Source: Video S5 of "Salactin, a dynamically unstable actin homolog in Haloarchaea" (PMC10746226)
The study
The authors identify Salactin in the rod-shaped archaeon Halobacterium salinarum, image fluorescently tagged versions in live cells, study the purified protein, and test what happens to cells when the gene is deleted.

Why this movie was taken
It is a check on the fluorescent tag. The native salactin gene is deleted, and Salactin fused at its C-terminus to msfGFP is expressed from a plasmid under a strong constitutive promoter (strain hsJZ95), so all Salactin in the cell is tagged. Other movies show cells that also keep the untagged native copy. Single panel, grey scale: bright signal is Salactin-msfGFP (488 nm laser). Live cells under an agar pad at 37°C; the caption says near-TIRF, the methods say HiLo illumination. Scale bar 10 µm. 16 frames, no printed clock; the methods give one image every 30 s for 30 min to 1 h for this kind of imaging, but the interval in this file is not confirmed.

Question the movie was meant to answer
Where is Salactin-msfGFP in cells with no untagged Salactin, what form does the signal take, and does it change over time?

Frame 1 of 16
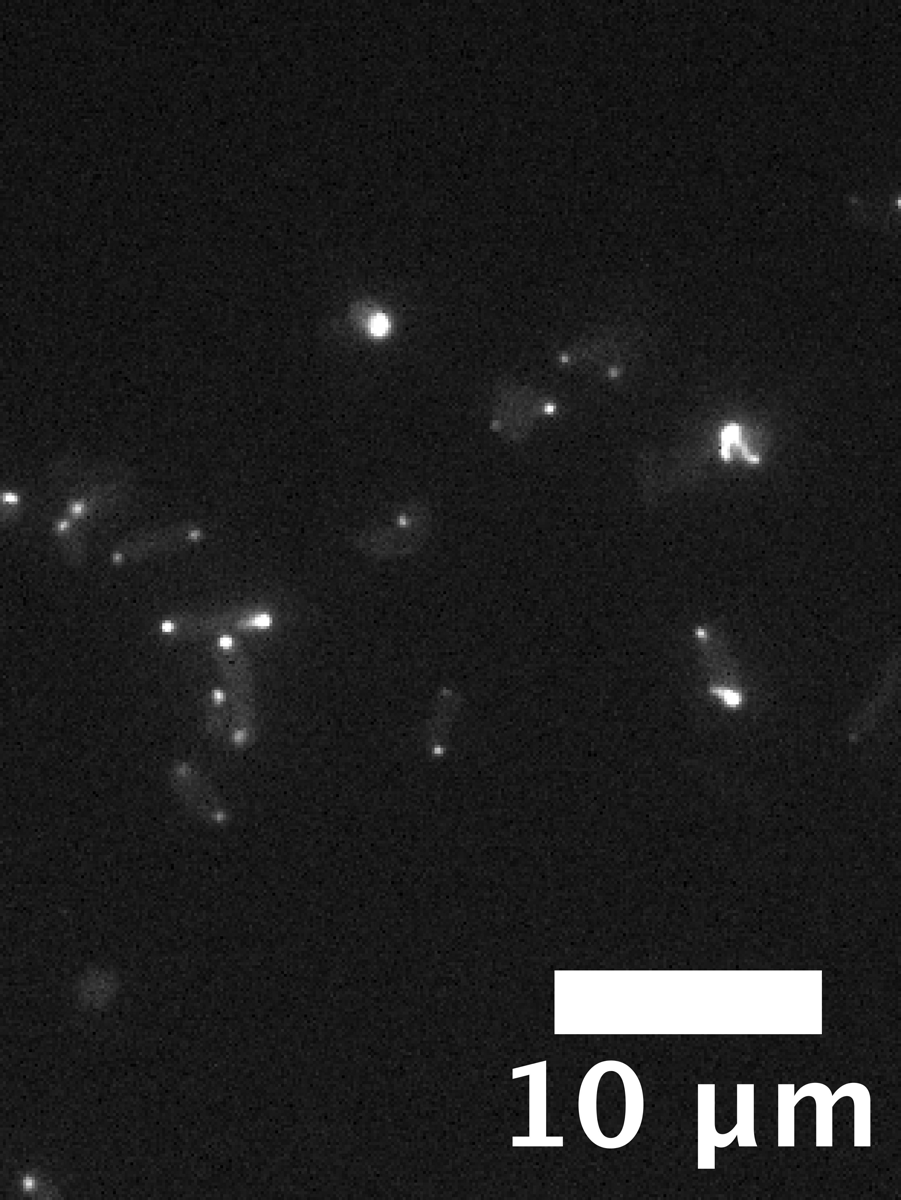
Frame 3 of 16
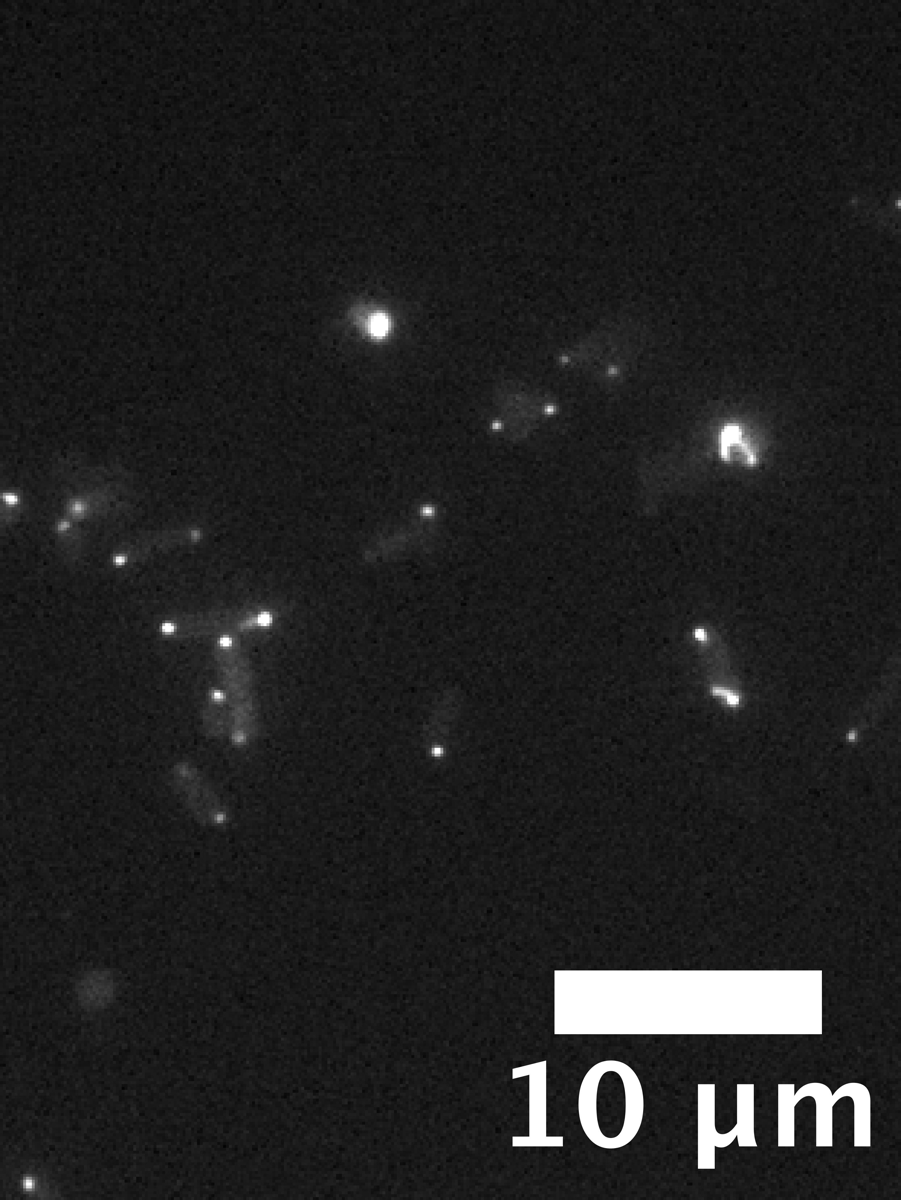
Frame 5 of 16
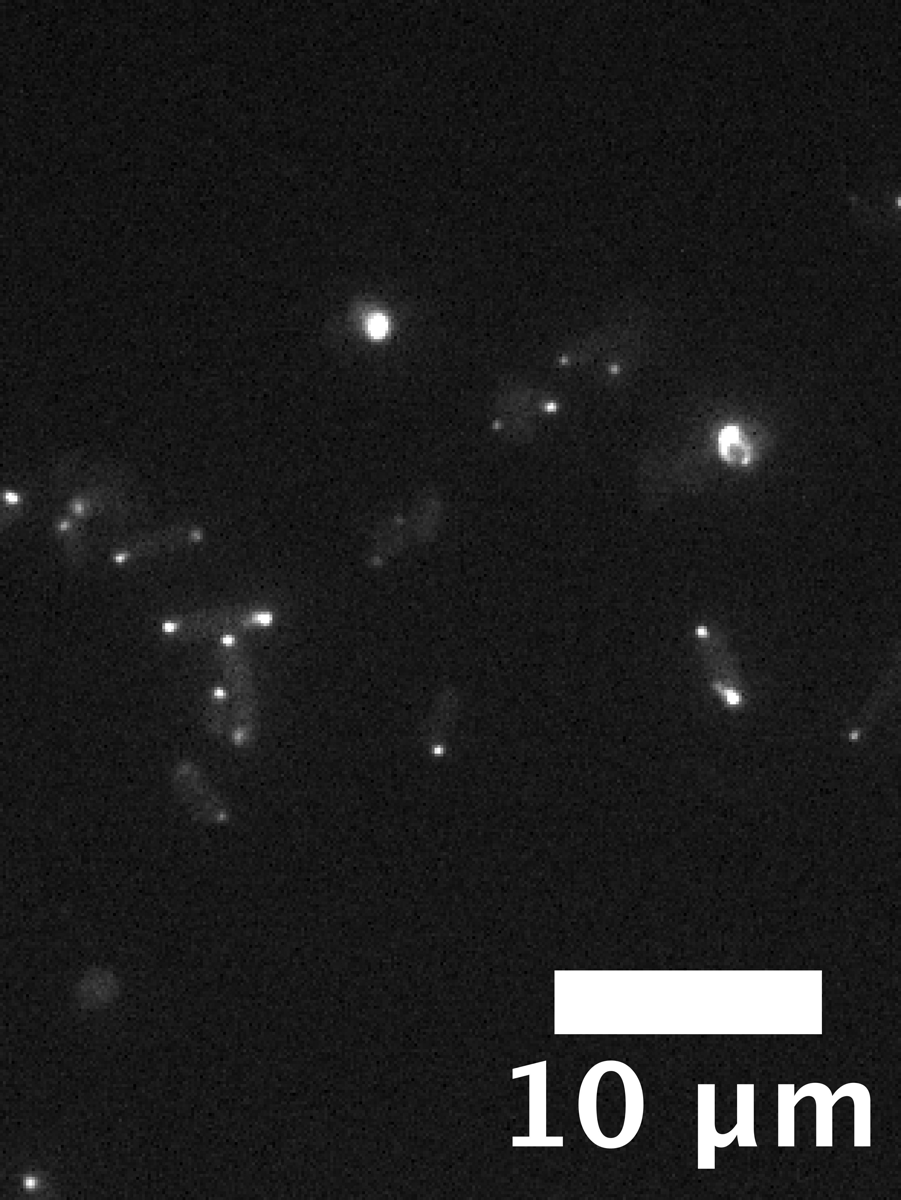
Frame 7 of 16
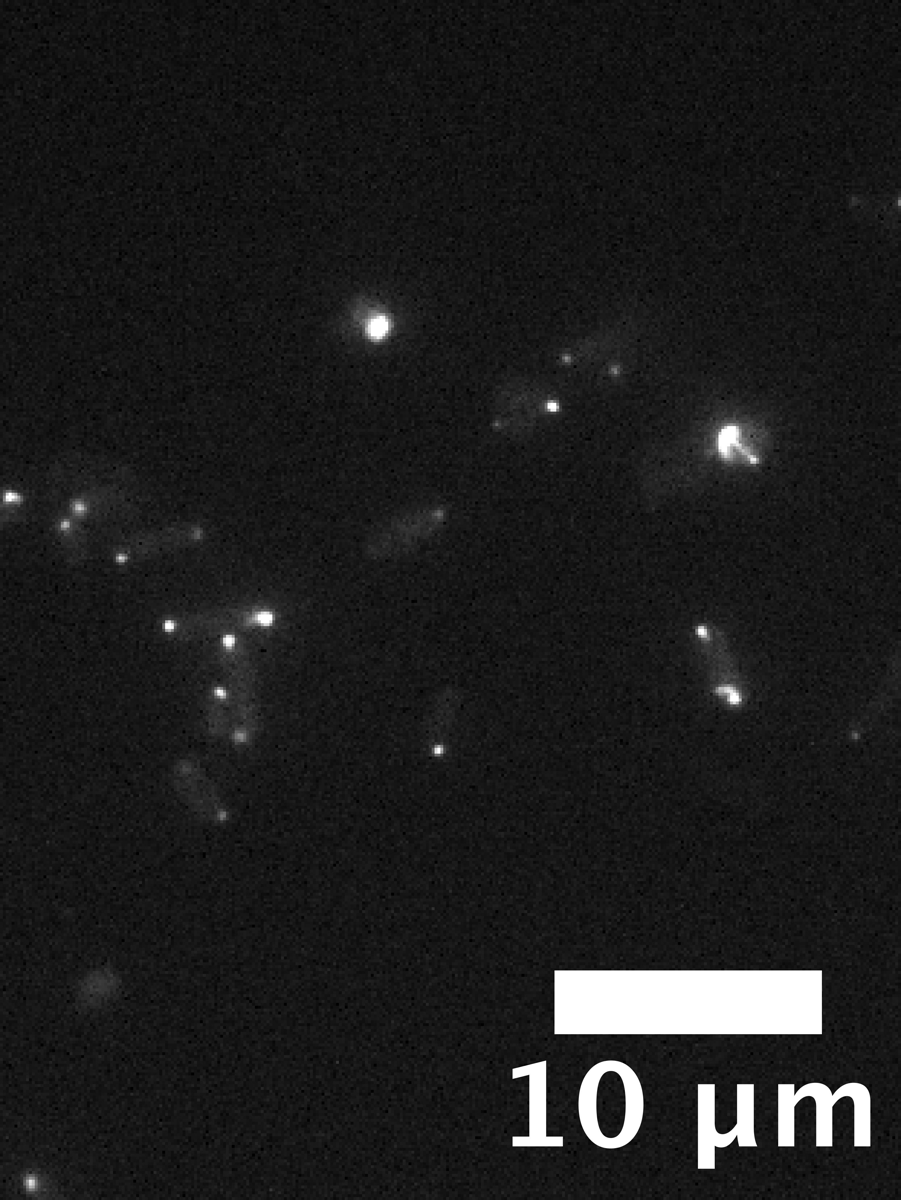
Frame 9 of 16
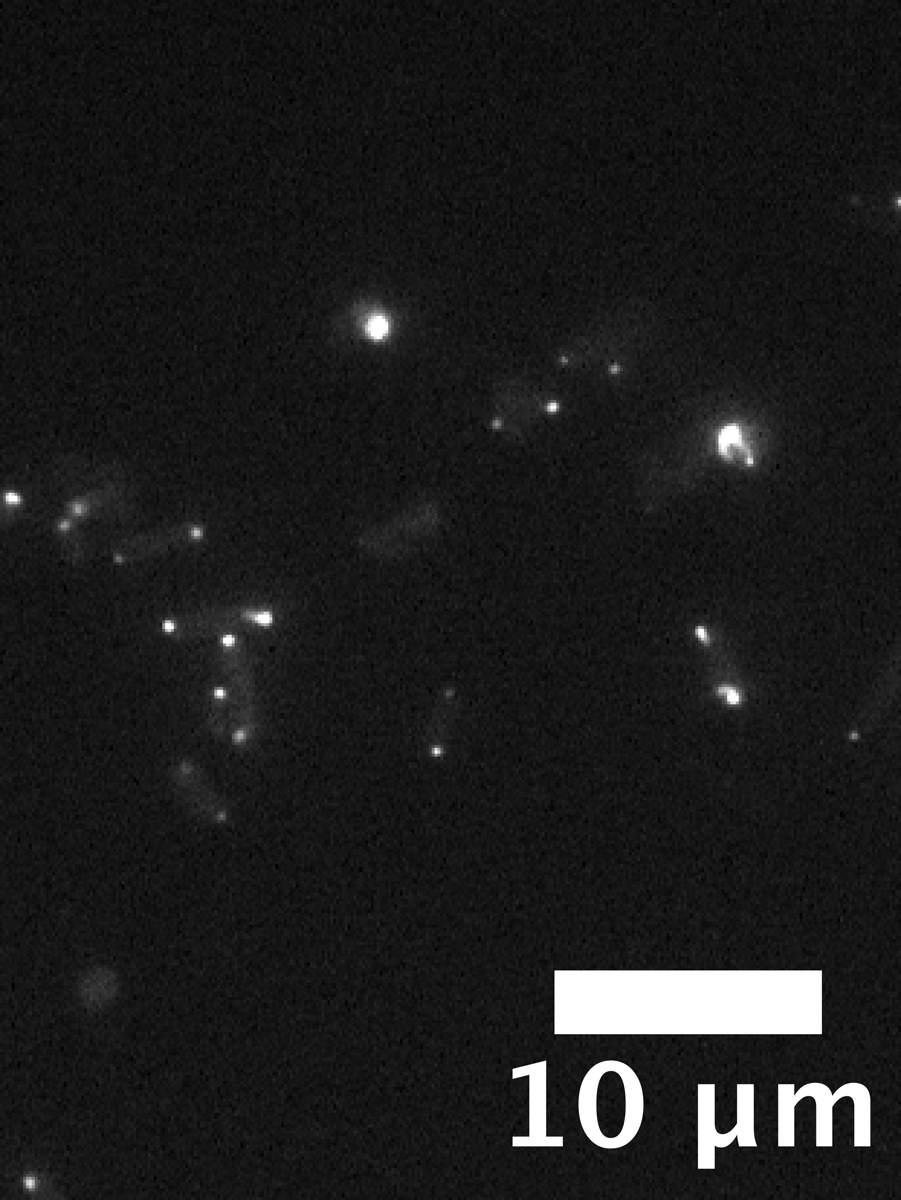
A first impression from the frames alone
Salactin brightness repeatedly swaps between the two poles of the same cell, sometimes within one frame. Seen: the left rod's lower focus falls as the upper rises by frame 9, reverses strongly at 10, flips at 12 and flips back at 13. The squat cell's weaker focus is high at 3, 10-11 and 15 and low at 4-7, 12 and 16, with its partner often moving oppositely. Inference: two polar polymers may compete for one limited subunit pool, perhaps with abrupt disassembly at one end. Full swings within one frame mean the true kinetics may be faster than the sampling, so no period can be assigned. Rocking in a thin illuminated layer could mimic this.

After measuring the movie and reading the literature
Protein at opposite cell ends brightens in alternation
In 4 of 9 two-spot cells carrying only a glowing version of the actin-like protein Salactin, one spot tends to dim when the other brightens, within single 2-minute steps, but whether the two ends share molecules or the cells merely rock in the light is untested.

Salactin is an actin-like protein that, in most strains studied, grows as filaments from the poles of Halobacterium salinarum and collapses. Here every Salactin carries GFP, and the authors report mainly foci, with rare filaments showing no dynamics. The first reader noticed the two foci of some cells trading brightness.

The pixels bear that out. In the left rod the lower focus reads 59 and the upper 158 at frame 9; one frame later they read 192 and 80, and the flips at 12 and 13 are present. Empty-aperture noise is about 3. The squat cell behaves as described. In all, 4 of 9 two-focus cells show opposition and five do not. Taken singly, only one of the four survives correction for multiple tests, and that cell is clipped; its masked fit drops to -0.21. As a group the nine pairs average -0.24, below all 1,500 re-pairings of foci between cells. Opposition therefore goes with sharing a cell, in this one movie.

The cause is untested. A static polar marker, z-stacks or bleaching would be needed and do not exist. The one available pool test went against the idea in the main example: the rod's diffuse body does not gain what its foci lose (slope 0.06, not -1), and only 2 of 8 cells come near balance. The rod's foci do not exchange one for one (-0.29).

Polymer turnover remains the likeliest basis. Frames are 2 minutes apart; at rates measured in other strains a filament adds half a micrometre in that time and collapses in under 30 s. The rod's lower focus is wider when bright, unlike defocus. If the rod were rocking, its diffuse glow should tilt. It seems to, near the foci, but in the rod this disappears at wider exclusion. Against this, the upper focus shows a defocus-like width trend and a weak inward signal, a neighbouring cell clearly moves, and the light depth is unknown. Rocking is disfavoured for the rod, not excluded.

Elsewhere, opposition is clear in one of five movies, borderline in one and absent in three, none from this strain.

I conclude that the alternation is real in the cells named, that polar turnover probably underlies it, and that competition for one pool is possible but unsupported by mass balance. Shared-pool theory and Cdc42 at yeast tips show the same pattern; the parts of the source paper read and its Fig S4C do not report it.

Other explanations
1. Rocking or rolling in a thin illuminated layer (about 28%). For: gives opposite signs and unconserved totals; a neighbouring cell visibly moves and its foci come and go; the rod's upper focus has a defocus-like width trend (slope -2.2, r -0.63); the rod's distance-to-asymmetry correlation is -0.38. Against: no tilt of the rod's diffuse body beyond 22 px; pole spacing sd 0.9 px of 81. Not excluded: the layer depth is unknown (captions near-TIRF, Methods HiLo), so the tilt test has uncertain power.
2. Independent turnover at each pole, opposed by chance in some cells (about 20% as the whole story). For: five of nine pairs not significant, three of four significant ones fail multiple-test correction, other movies mostly near zero. Against: group mean below all 1,500 re-pairings.
3. Clipping, lamp flicker, drift or bleaching (under 5%). Shared changes would move foci together; cross-cell mean is +0.06.
4. A regular Min-type oscillator (under 5%): no periodicity, both poles stay occupied.

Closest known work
Nearest: PMC10746226 (source, opened): Salactin grows and collapses from poles in other strains. Left as new: foci of sole-copy Salactin-msfGFP change strongly between 2-min frames, with opposite changes at the two poles in 4 of 9 cells.
PMC9246132 (opened): theory that structures sharing a limiting pool show large anticorrelated size fluctuations. Same predicted pattern; no archaeal data.
PMC7464287 (opened): model of anticorrelated Cdc42 fluctuations at fission yeast tips. Same two-pole opposition; a membrane GTPase, not a polymer.
PMC4911067 (opened): pSK41 ParM filaments in cells, no catastrophic disassembly and no opposing poles in the passages read.
PMC2749335 (search listing only): rapid pole-to-pole MinD-GFP oscillation.

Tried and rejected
Gaussian fits with clipped pixels masked: rod -0.52, squat -0.55, horizontal rod -0.45 and right rod -0.21; widths are unreliable for filament-shaped foci. Tilt test with 13 px exclusion: positive in 8 of 8 cells, apparently favouring rocking. With wider exclusion it faded in the rod, squat, horizontal and right rods and was negative in one cell; part was spill-over, but in the horizontal and right rods it also included filaments reaching inward. Period: none. Conserved sum of foci: fails in the rod (CV 16%); steady in the two brightest cells (CV 4%), where clipping makes it uninformative. Foci sum against diffuse body: near -1 in 2 of 8 cells only. Wider apertures in the other movies: S4 down to -0.40, S6 -0.57, S1 -0.07 to -0.25, S3 +0.15 to +0.18 at zero lag; these include filaments and slow trends.

